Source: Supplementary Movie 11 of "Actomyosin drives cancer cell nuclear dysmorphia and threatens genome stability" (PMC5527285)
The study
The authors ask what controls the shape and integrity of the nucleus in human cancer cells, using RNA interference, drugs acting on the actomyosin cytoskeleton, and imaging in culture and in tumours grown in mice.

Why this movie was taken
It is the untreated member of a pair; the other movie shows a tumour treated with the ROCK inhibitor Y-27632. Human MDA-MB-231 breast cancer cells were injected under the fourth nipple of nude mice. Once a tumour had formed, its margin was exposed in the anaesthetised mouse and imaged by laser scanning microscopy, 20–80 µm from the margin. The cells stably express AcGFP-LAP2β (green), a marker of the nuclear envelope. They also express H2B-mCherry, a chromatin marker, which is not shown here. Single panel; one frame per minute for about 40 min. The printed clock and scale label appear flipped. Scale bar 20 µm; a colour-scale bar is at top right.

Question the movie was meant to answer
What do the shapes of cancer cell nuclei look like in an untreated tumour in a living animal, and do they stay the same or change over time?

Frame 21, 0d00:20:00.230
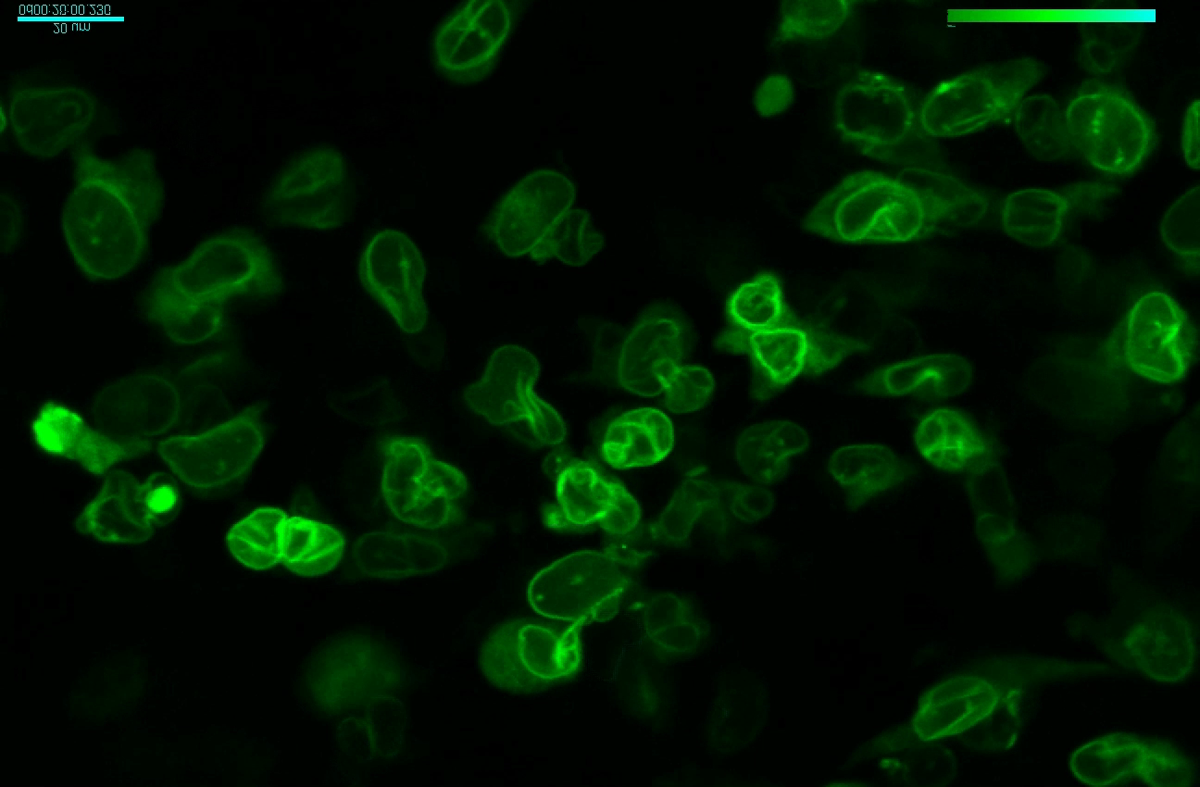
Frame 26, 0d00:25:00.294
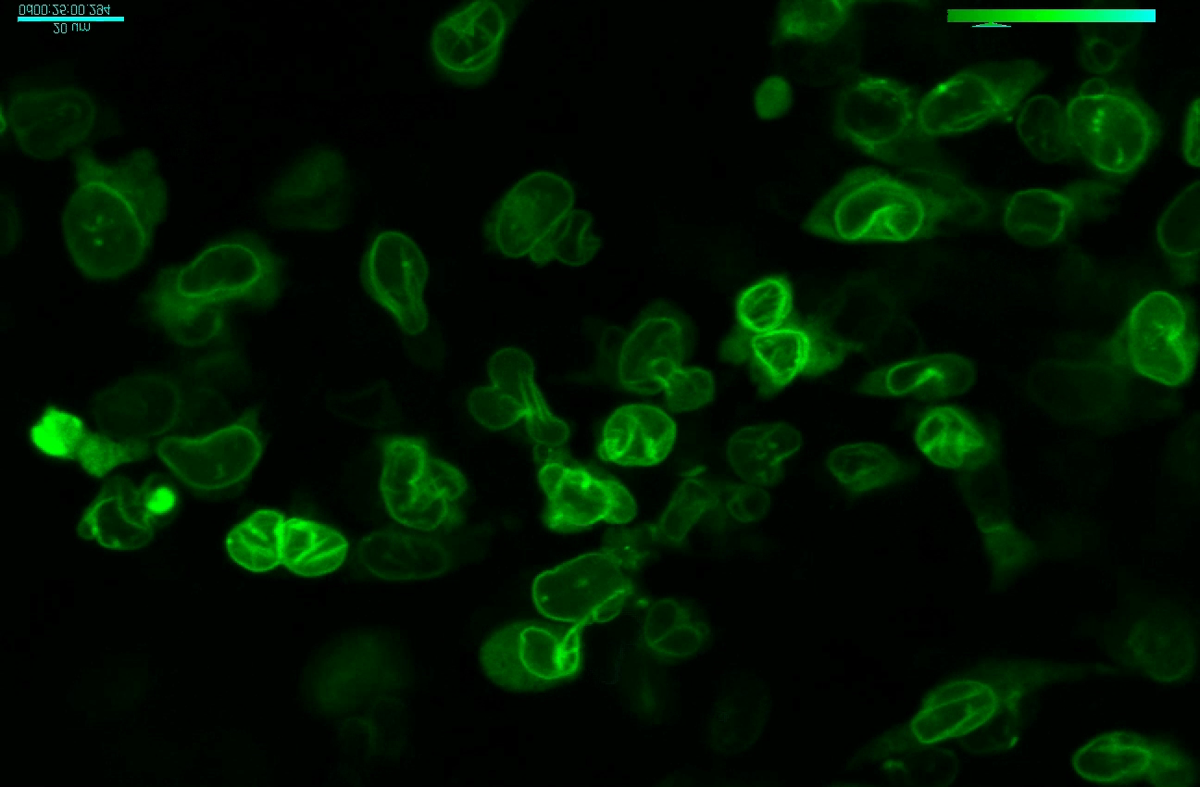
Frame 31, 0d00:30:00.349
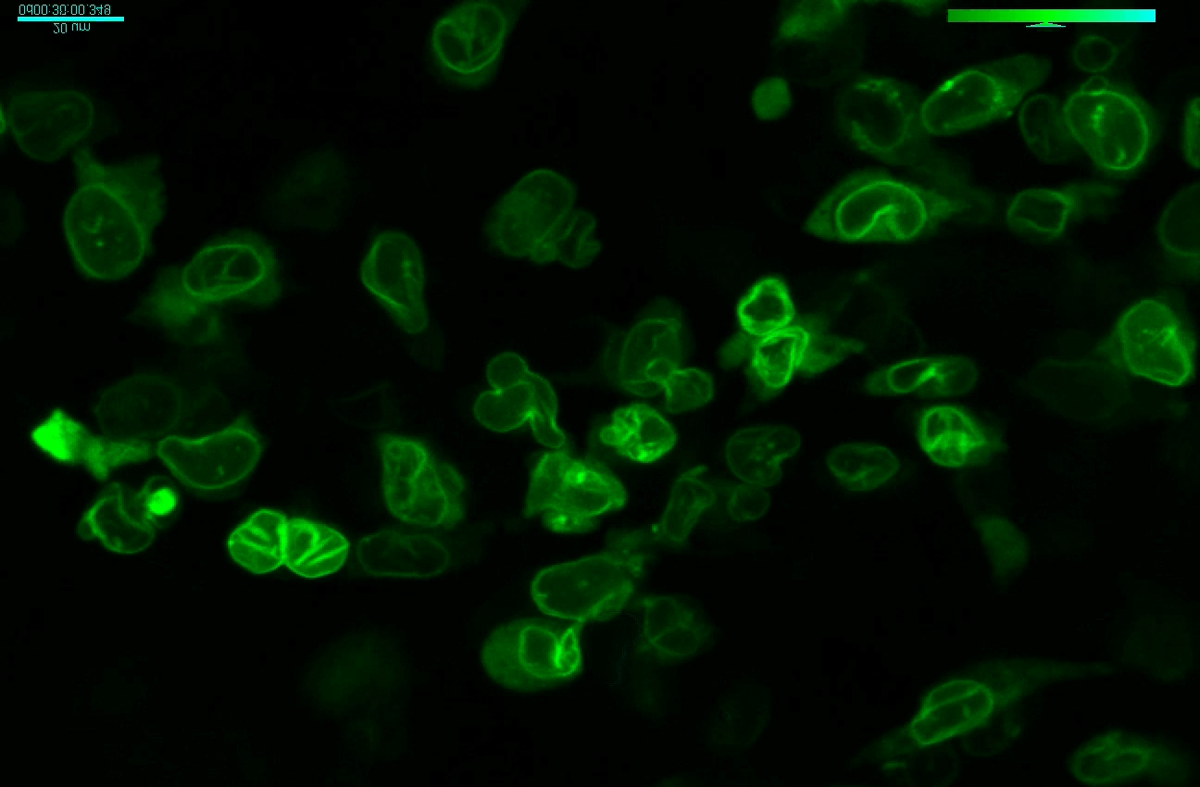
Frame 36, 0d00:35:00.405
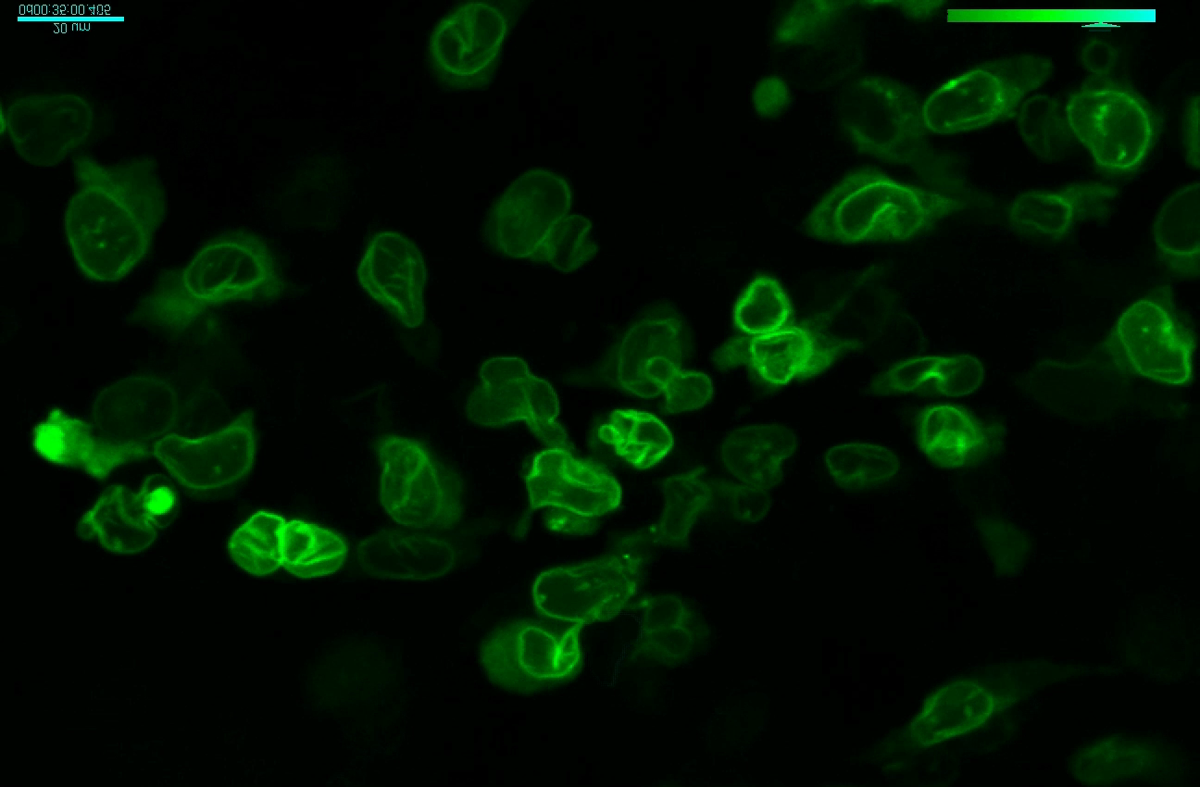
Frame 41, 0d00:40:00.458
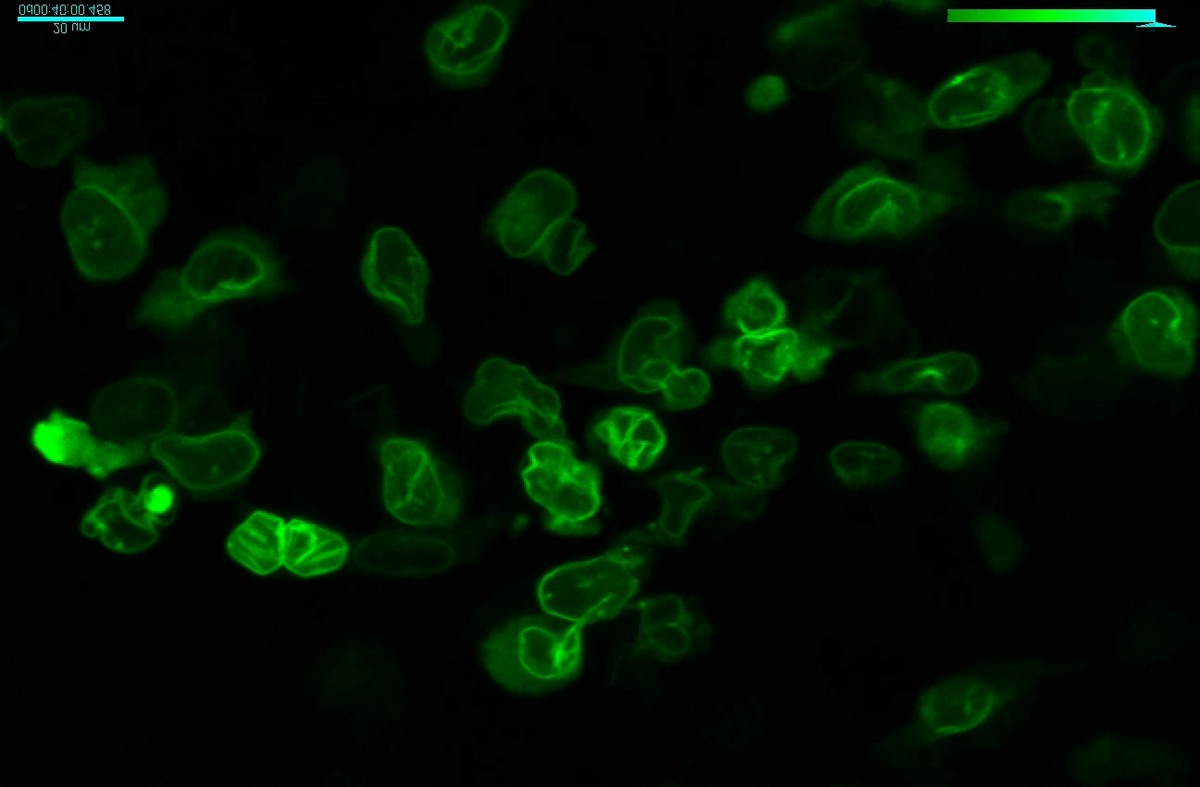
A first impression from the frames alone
A compact LAP2β focus appears as a nuclear protrusion becomes a broad lobe, then fades. Seen: a small bright spot, more compact than the neighbouring line-like folds, stands out in the creased nucleus from about frames 25-26. It stays with the nucleus through about frame 34, while the slender protrusion gives way to a broad lobe (frames 27-30). It is no longer distinct by frames 36-37, although folds remain bright. Known: LEM-domain envelope proteins, the family LAP2β belongs to, can be recruited through BAF to sites of nuclear envelope rupture and leave a local patch for minutes. Inference: this could be a repair patch formed when the protrusion strained the envelope, which would be a rupture clue inside a movie that otherwise cannot report rupture. A folded membrane seen end-on, or an infolding pinched between lobes, is the simpler alternative.

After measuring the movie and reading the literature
Bright nuclear spot is probably a fold corner
In one tumour-cell nucleus a bright spot on the nuclear envelope is real, but it grows out of a fold already there and is made by a marker fragment lacking the part needed for the proposed repair response, so it is probably a crease rather than a repair patch, although no three-dimensional image covers it.

This concerns one spot in one nucleus. Two decisive tests cannot be run on these files: no z-stack covers the spot, and no leakage, BAF or cGAS reporter was imaged. Fold geometry and rupture are therefore both untested.

What is seen: the spot is real, but it does not start from nothing. A hook-shaped fold occupies the place at frames 21-24, tightens into the spot by 25-26 and spreads back into a line from 32. Peak brightness climbs smoothly from 199 to 247 and falls to 154 by frame 36. Measured against its immediate ring, contrast does not rise. Measured against the whole nucleus it does, from about 1.8-2.1 to 2.2-2.5, and the spot becomes rounder. So the first reader was right that it becomes distinct while the lobe forms. A second bright point, at another lobe neck of this nucleus, lasts 25 minutes and fades as the first brightens, which suits one refolding event but makes it a poor independent control. Bright points are frequent in this movie and in the treated tumour (75 and 83 long, high-contrast tracks), but I did not sort folds from particles.

The proposed repair mechanism has a specific weakness. BAF recruits membrane proteins to ruptures through their LEM domain. This reporter is rat LAP2beta 244-453; the shared N-terminal LEM domain lies at 111-152 (numbered in LAP2alpha). The reporter lacks it. Failure to mark BAF-dependent repair is inferred, and indirect gathering remains possible.

Movie 10 shows the same nucleus with chromatin. The spot has no chromatin gap or hernia. It has a modest H2B excess, beyond bleed-through but already present before the spot peaked, which fits overlapping layers or a chromatin edge. At the small protrusion, 8-11 um away, a bleb carries as much H2B as the nucleus with weak LAP2beta. It has a faint outline, and lobe interiors are dim too, so it is a candidate only. The paper reports comparable sites in other nuclei (Supp. Fig. 14b; Fig. R4) and scores rupture in 7% of 427 non-motile and 35% of 54 motile cells (Supp. Fig. 13c), so rupture in this tumour model is neither new nor rare.

I conclude: fold corner about 80%, overlapping layer about 12%, repair-related about 5% in total, artefact about 3%. Envelope folds are known. The observation is partly confirmed, the repair reading is not supported, and interest is low.

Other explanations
Overlapping layer from a second lobe, nucleus or cell at another depth: about 12%. For: stacked outlines, apparent plane change at f19-21, H2B excess beyond bleed-through. Against: smooth development from a fold. 
Repair patch through LEM/BAF recruitment: about 2%. For: minutes-long, compact, timed with the lobe. Against: no LEM domain in the reporter, no H2B defect at the spot. 
Indirect gathering of reporter at damage (via lamins or incoming membrane): about 3%. For: not excluded by the construct, and the paper scores rupture in 7% of 427 non-motile and 35% of 54 motile cells in its intravital movies, so rupture is not rare. Against: no direct evidence here. 
Display, noise or bleaching artefact: about 3%. Against: smooth tracking in two separately encoded files.

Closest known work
Nearest: PMC13650492 (opened, passages): nuclear wrinkles are inward envelope folds attributed to excess envelope area; same class of structure, but lamin B1 in cultured epithelial cells. Left as new: nothing of substance, only one fold corner in a tumour in vivo. 
PMC5527285 (opened, source): envelope-poor chromatin in vivo in other nuclei; no LAP2beta spots. 
PMC9617480 (opened, passages): BAF recruits LEM-domain proteins to ruptures; laser-induced, fibroblasts. 
PMC11417337 (opened, passages): LEM domain of LAP2 binds BAF, residues 111-152; LAP2alpha. 
PMC9512039 (opened, passages): repair review naming Lem2 and Man1; the passages read do not show LAP2beta recruitment. 
PMC5974750 (opened, abstract only): LEM domain in all LAP2 isoforms. 
PMC8909658 (search abstract only): BAF brings LEM proteins and A-type lamins to ruptures. PMC6605789: not in the open collection.

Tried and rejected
Bleaching, saturation, repeated frames: not the cause. New patch by local contrast: came out negative. New patch by brightness relative to nucleus mean and by roundness: came out positive, kept as evidence against my reading. Bright-point census in Movies 11 and 12 (a check returned only a picture): common, but classes mixed, so it neither proves folds nor supports a drug comparison. H2B gap at the spot: none. Bleed-through fit on an H2B-poor neighbour: slope 0.04, so the H2B excess at the spot is not bleed-through; its cause is open. Bleb test by LAP2beta-poor area: not specific. Z-sections in Supp. Fig. 14: do not cover the spot.

